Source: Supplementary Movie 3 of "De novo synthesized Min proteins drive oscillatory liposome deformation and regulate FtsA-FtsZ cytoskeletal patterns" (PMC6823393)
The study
The authors make the E. coli division-regulating proteins MinD and MinE from their genes in a cell-free expression mix (the PURE system), on flat supported lipid bilayers and inside liposomes, and film how they behave with membranes and with the division proteins FtsA and FtsZ.

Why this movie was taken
It is a comparison experiment with purified proteins instead of proteins made on the spot. There are no cells. Purified eGFP-MinD and MinE (1 µM each) with 2.5 mM ATP were placed on a glass-supported bilayer (DOPC/DOPG 4:1) in a PUREfrex 2.0 reaction that had already been run to express an unrelated protein (phi29 terminal protein). Grey level is eGFP-MinD fluorescence (brighter means more eGFP-MinD), seen from above; Methods describe spinning disk imaging at 37 °C with a ×100 objective for such assays. Two videos are played one after the other, so the cut between them is not a change in the sample. Scale bar 10 µm. Frame interval not stated.

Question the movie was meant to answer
How is MinD distributed on the membrane over time when purified MinD and MinE are used, and does the PURE background affect this behaviour?

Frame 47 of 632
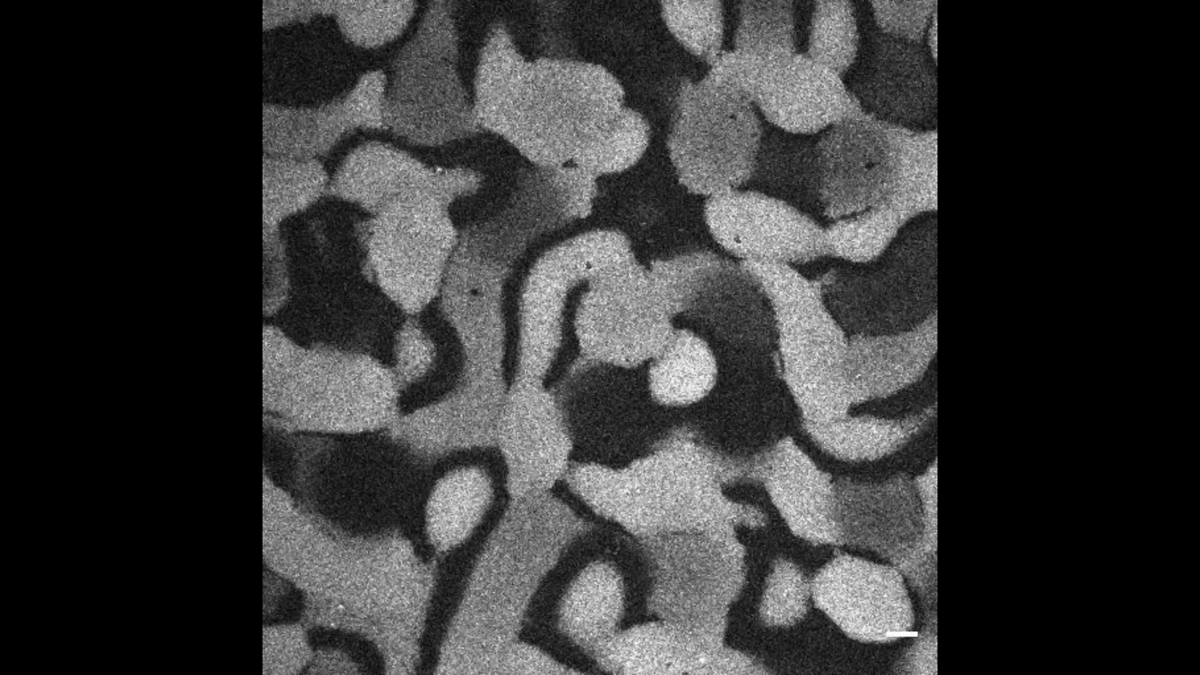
This is a rebuilt core of the E. coli division-site system, with no cells. MinD is an ATPase: with ATP bound it dimerizes and inserts short amphipathic helices into the membrane, favouring anionic lipids such as the DOPG here, and bound MinD recruits more MinD. MinE, unlabelled here, binds membrane MinD and triggers ATP hydrolysis, releasing MinD into solution, where it must reload ATP before rebinding. In rod-shaped cells this cycle drives pole-to-pole oscillation, keeping FtsZ rings at midcell; on open bilayers, purified proteins commonly form travelling waves. The experiment asks what pattern they form against the PURE mix's crowd of translation proteins, nucleotides and salts.

MinD is already strongly patterned. It occupies patches mostly tens of micrometres across, separated by membrane holding little MinD, so attachment and release are out of step from place to place. Coverage is not simply on or off: dense patches adjoin areas of intermediate density, probably regions at different stages of loading or MinE-driven release. Some borders are abrupt while others fade gradually, hinting at moving fronts and tails, but one frame cannot give direction or exclude static domains. The patches are irregular, with no regular parallel wave train.

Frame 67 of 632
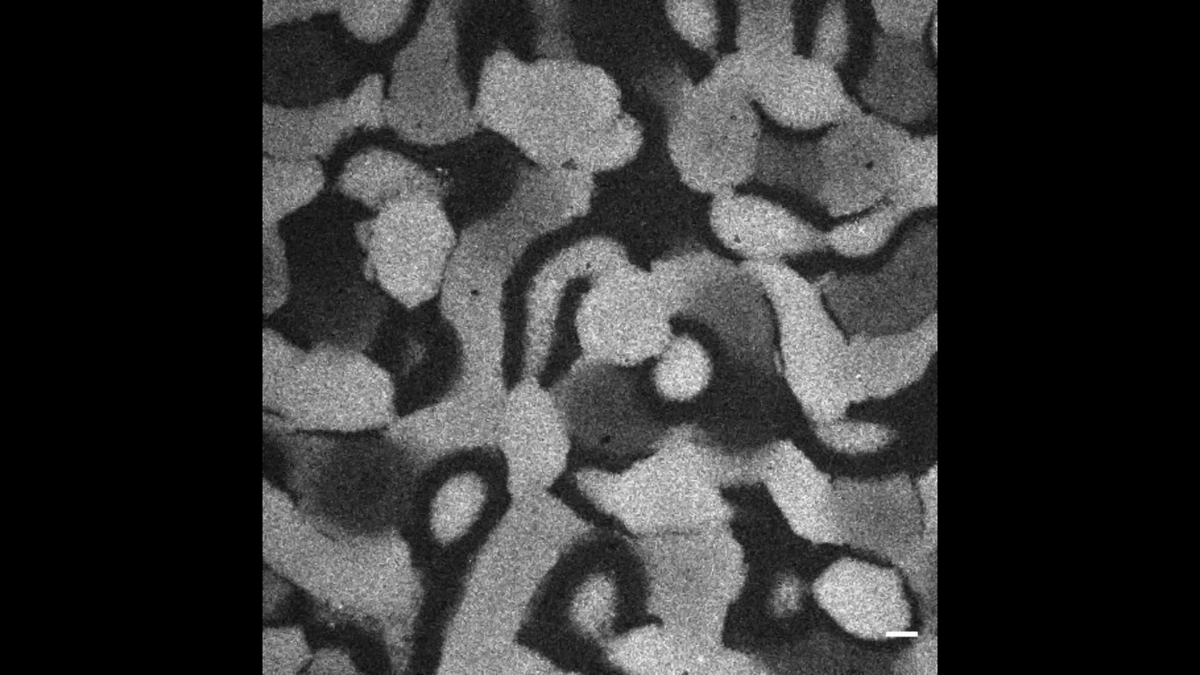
MinD is loading onto some membrane while being stripped from other patches, so these are not static domains. Release works mainly from the edges inward: isolated dense patches shrink as their MinD-poor surrounds widen, the smallest fade almost to nothing, and the arched band thins and dims. MinE probably concentrates at those edges, where it can release a MinD, stay on the membrane and attack the next one. Freed membrane stays largely empty for now, perhaps because lingering MinE blocks reloading.

Loading looks different. The MinD-poor area beside the central oval patch fills in faintly and broadly, and several intermediate areas, including the two rounded ones, brighten toward their dense neighbours while their outlines hardly move. This supports the earlier guess that many intermediate areas are still loading, and suggests MinD-ATP attaching from solution across a whole region, then recruiting more, rather than only a front spreading sideways. Both halves of the cycle therefore run in the PURE background.

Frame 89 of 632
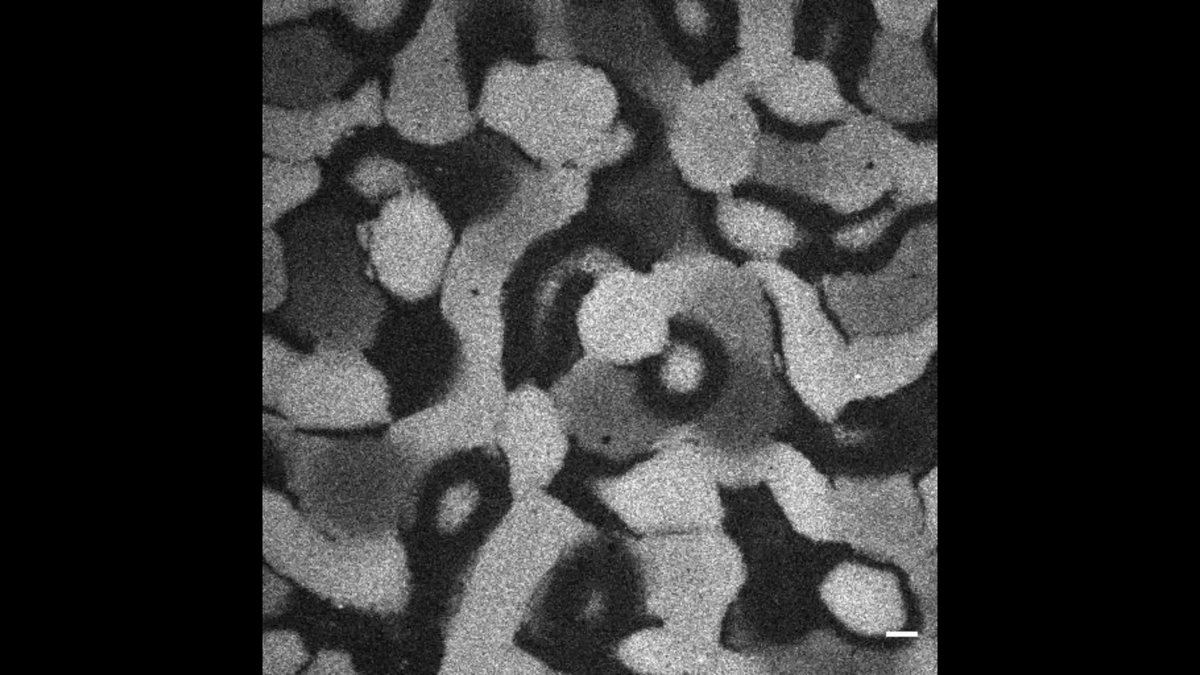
MinD is now reloading the membrane that has been empty longest, while MinE clears what is left of the older islands. The wide gap below the large upper patch, bare at the start, gains a faint even haze, and the partly filled areas around the central oval and along the left side keep brightening. Because the haze rises across whole areas, MinD-ATP is attaching from solution, although it builds up first beside some dense neighbours, so recruitment by bound MinD probably adds to it.

Reloading stops short of the retreating edges. The central oval shrinks inside a widening MinD-poor moat even as the membrane beyond fills, and the spots that have just vanished leave bare membrane. This supports the idea that lingering MinE makes freshly cleared membrane refractory, though MinE is not visible here. The arched band also dims across its width, so release is not confined to edges once a strip is thin.

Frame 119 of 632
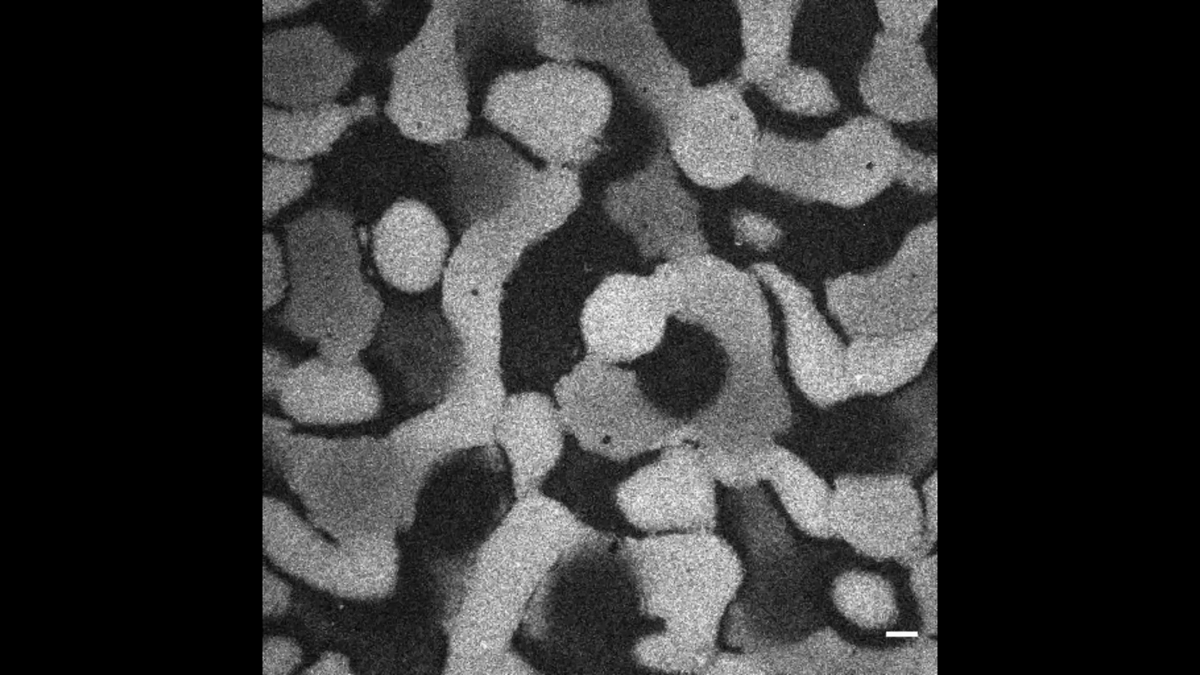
MinE finishes clearing the smallest MinD islands while the membrane freed earlier fills up. The central oval shrinks, then loses density across its whole area and vanishes, as does the arched band. Release therefore speeds to completion once an island is small, probably because MinE at its rim soon reaches every MinD inside. The small oval to its upper right and the lower-right oval are still shrinking from their edges.

Where the central oval stood, the membrane is now bare, and the outer border of this hole has barely moved although MinD beside it has thickened to near the density of its older neighbour. Recruitment by bound MinD thus does not push the border inward, which fits membrane kept refractory, probably by lingering MinE.

Loading instead starts in other gaps: the haze below the large upper patch has become a distinct patch, and fresh haze appears beside the left-hand band and between the lower-right patches. Roughly, membrane cleared first reloads first, so neighbouring patches run the same cycle out of step.

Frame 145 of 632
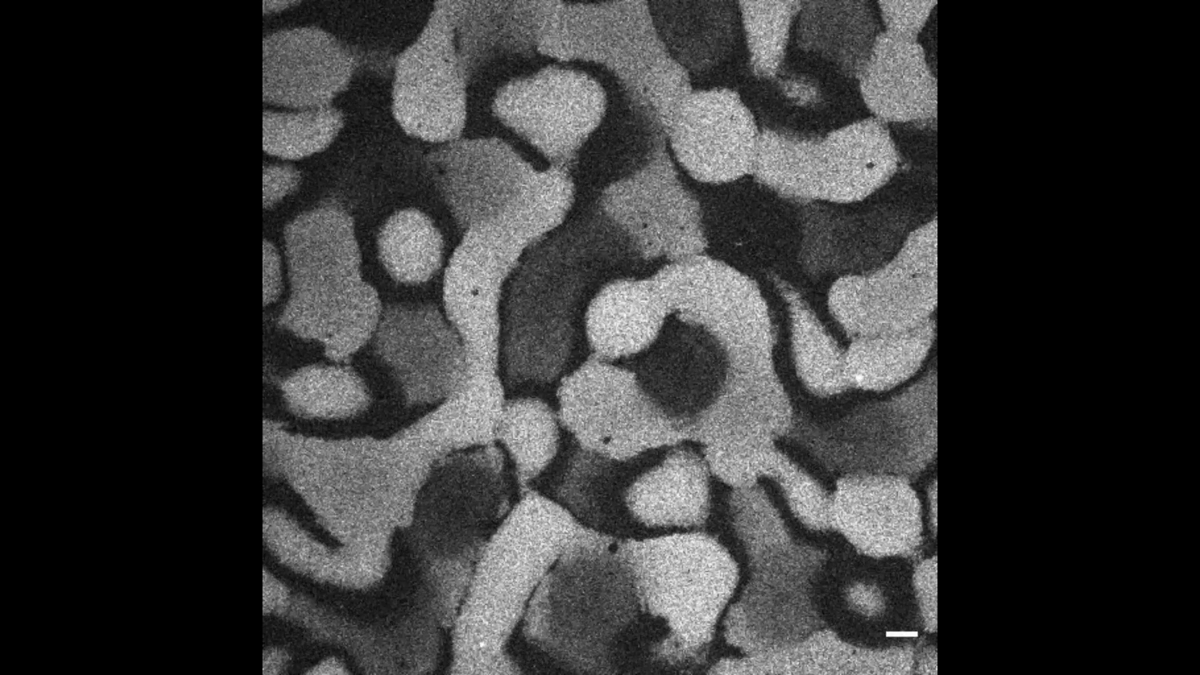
MinD now reloads the membrane that the central oval left bare. By the end, a faint haze covers most of this hole while its border has hardly moved. Attachment from solution across the area fits this better than MinD spreading in from the dense ring. The rim of this hole was cleared well before its middle, where the last of the oval vanished, yet rim and middle begin to fill almost together. Lingering MinE left behind by local release therefore cannot be the whole clock for the bare period; something shared across the hole, probably exchange of MinD and MinE through the solution above it, seems to set the start. The long gap to its left began filling earlier and is now brighter, as are two gaps at the upper edge, and the site of the small upper-right oval, which has just vanished, stays bare. From one hole to the next, then, reloading still roughly follows clearing.

The ring's thinner sectors catch up with its denser ones, suggesting that loading approaches a ceiling. Meanwhile MinE probably keeps stripping older islands from their rims: the lower-right oval and a patch near the upper right are reduced to small spots, and the left-hand oval contracts inside a bare moat. Earlier gaps become patches as old patches become gaps, an exchange in place rather than a travelling wave train so far.

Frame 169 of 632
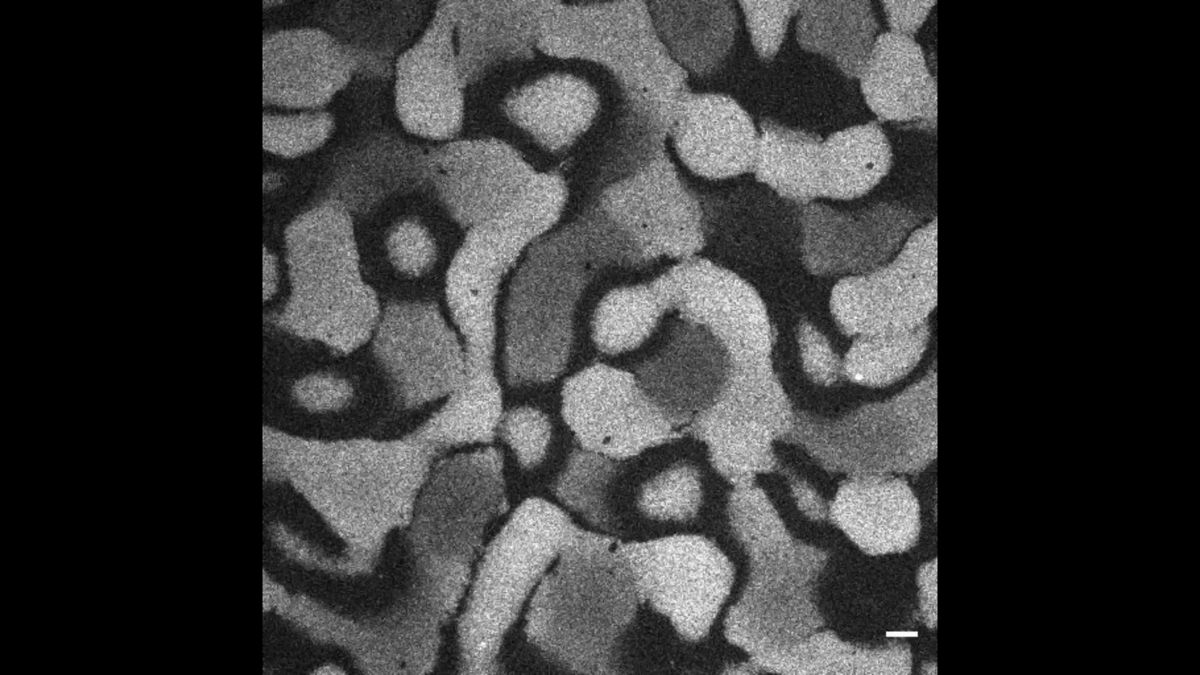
MinD keeps reloading the hole left by the central oval, now a distinct, even patch of intermediate density. Its outline stays put while it brightens, and its rim and middle keep nearly the same density although they were cleared at different times, which again favours attachment from solution plus local recruitment, timed for the hole as a whole. The long area to its left also fills, and faint haze reaches the site of the small upper-right oval, bare at the last note. The two last remnants, near the upper right and lower right, have vanished and left bare membrane, so whole holes still refill roughly in the order in which they emptied.

Old and young patches respond differently at their borders. The ring's dense upper-left lobe retreats, as do the left-hand ovals and the patch below the ring, while younger patches facing the same bare channels mostly hold their edges and brighten. An edge alone is therefore not enough for release; MinE probably has to build up on older MinD first. The ring is also starting to break up: a thin MinD-poor seam opens along its lower part, perhaps where sectors loaded at different times meet.

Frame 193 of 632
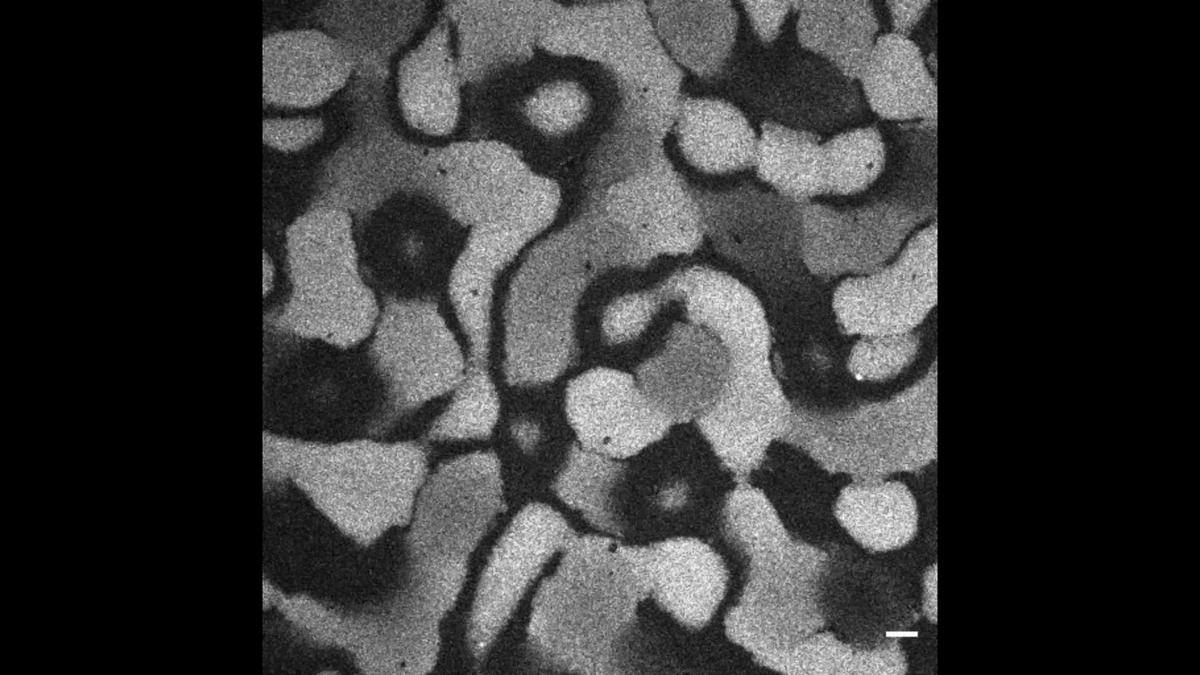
MinD has now largely traded places with bare membrane: roughly seven-tenths of the membrane that was MinD-poor at the start carries MinD, and about two-thirds of what was dense is poor. Neighbouring areas are filling and emptying in turn at nearly fixed places, the mark of a standing wave rather than of bands moving across the membrane.

MinE is probably cutting joined MinD sheets into separate islands, and each cut gives it new edges to attack. The ring's lower seam has opened into a MinD-poor wedge that joins the moat around the oval below, and its upper-left lobe hangs on by a thinning, dimming neck. The long left-hand band pinches and separates from the broad patch below it. Older ovals shrink first and dim late: several at the left, below the ring and at the right are now faint spots or gone, while the upper oval has lost nearly half its area yet stays dense.

MinD meanwhile keeps loading the former central hole. The density step against the older ring remains fairly sharp as it narrows, suggesting that bound MinD mixes little sideways. The two holes whose remnants had vanished at the last note, near the upper right and lower right, now gain haze, whereas the newest clearings stay bare, again showing a delay before refilling.

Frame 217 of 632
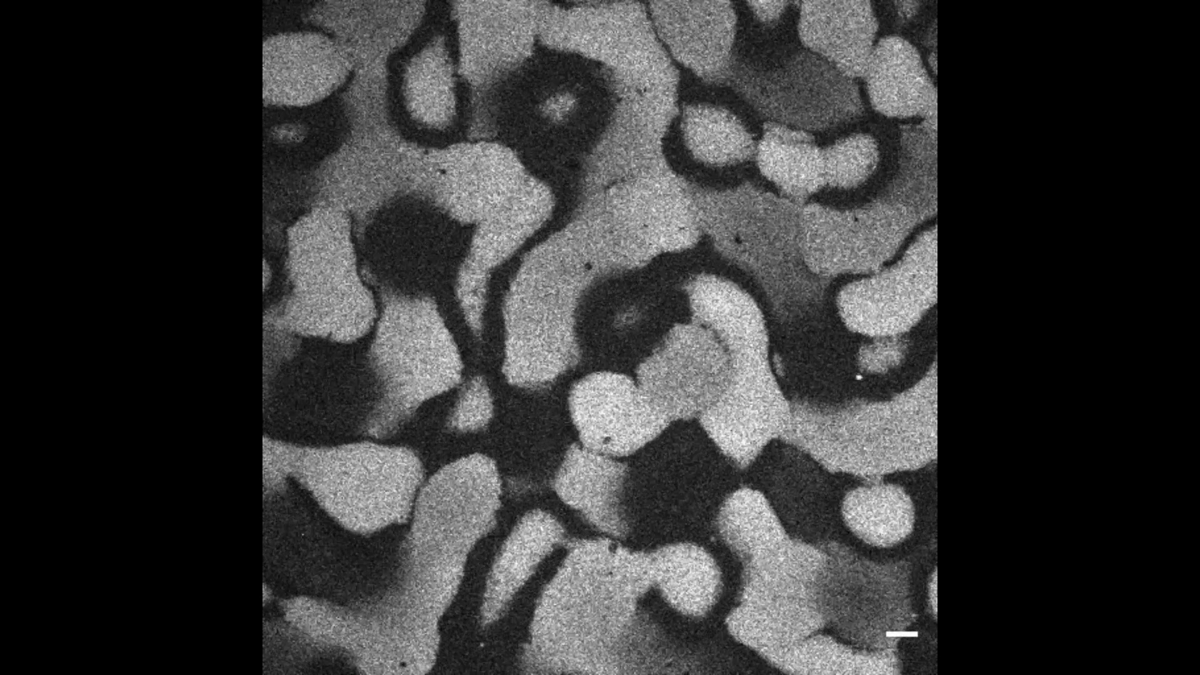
MinE now opens new borders inside continuous MinD sheets, at joins between areas of different age. A thin MinD-poor line appears where the refilled central patch meets the older right arm of the ring, and a fainter one where two unequally loaded areas meet above it. This strengthens the guess that seams form where sectors loaded at different times touch. MinE probably builds up along the older side's former edge and starts releasing MinD there before the younger side is ready.

Existing cuts finish. The ring's upper-left lobe loses its neck, then shrinks and dims quickly to a faint spot. The upper oval, still dense at the last note, shrinks to a small remnant, the ring separates from the lower-right patch, and the left-hand band's tail is cut from a dwindling fragment.

MinD meanwhile thickens in the central patch and the holes near the upper and lower right. The long area left of the ring nearly matches its older neighbour, consistent with loading approaching a ceiling.

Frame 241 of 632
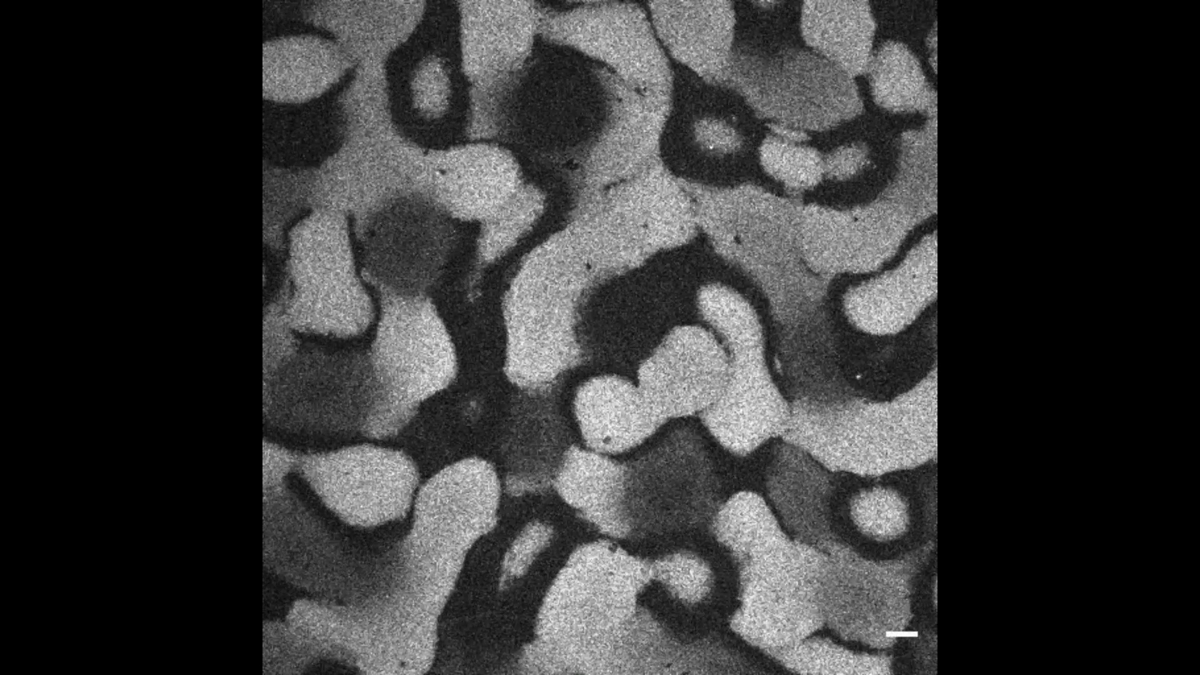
MinD is now filling the second generation of holes, and where it loads depends on the age of its neighbours. In the hole below the ring, and in the gap to its left, an even haze rises over the membrane. Below the ring it grades into the younger patch on one side but leaves a bare channel along the older ring. This fits MinD attaching everywhere except where MinE, probably concentrated at retreating old edges, releases it as fast as it lands.

MinE completes several clearances: the ring's cut-off lobe and the upper oval's remnant vanish, and their sites remain largely bare. At the right, the lower oval separates from the band above and shrinks.

The central patch now nearly matches its older neighbours. Its seam with the right arm opens mainly at the upper end, next to bare membrane, without cutting through. A join between ages may therefore be only a weak point, with MinE release advancing most readily from an exposed edge.

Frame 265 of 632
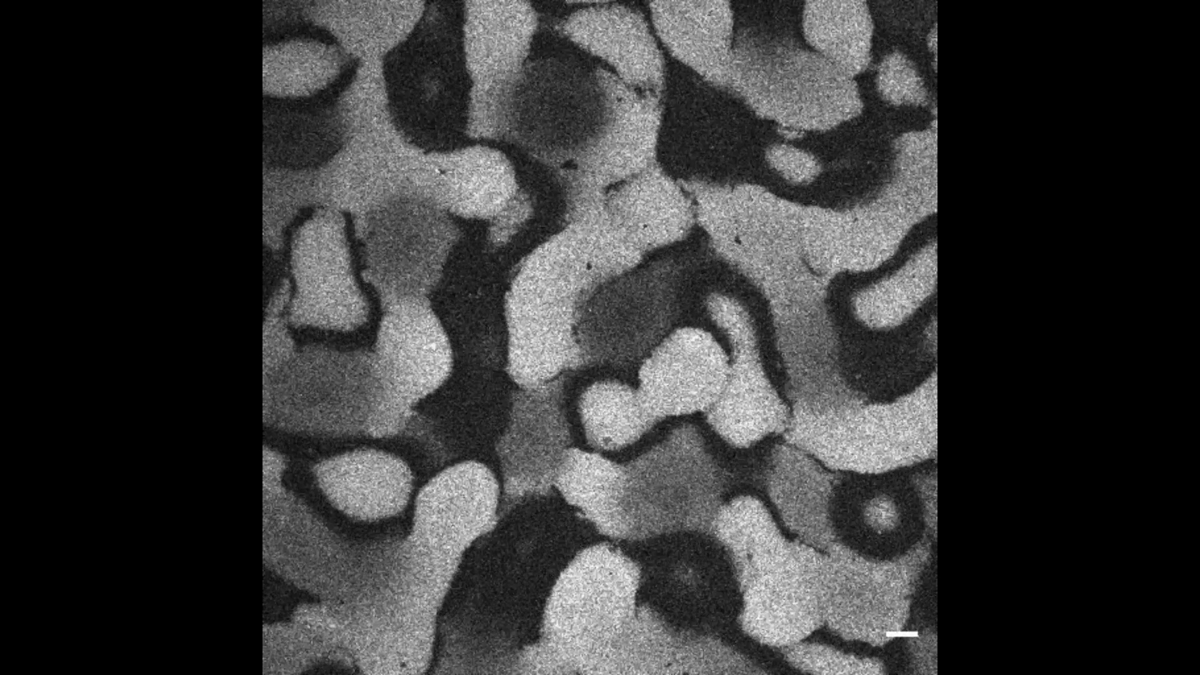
MinE is now releasing MinD along the age boundary between the refilled central patch and the older right arm, and almost all the loss falls on the older side. The seam deepens from its exposed upper end while the arm thins and its tip dims, yet the central patch keeps its edge there. This supports both earlier ideas: release enters from an open border and favours MinD that has been bound longer, probably because more MinE has accumulated on it. Similar dark lines sharpen where unequally loaded patches meet at the lower right.

Small islands again dim across their width as they shrink. Several at the top and lower left vanish or nearly so, and the lower oval loses its neck and fades to a faint spot.

MinD meanwhile loads the hole above the central patch as a broad haze, leaving a bare channel beside the retreating arm, and the right-hand gap approaches its neighbours' density. The freshest clearings stay bare.

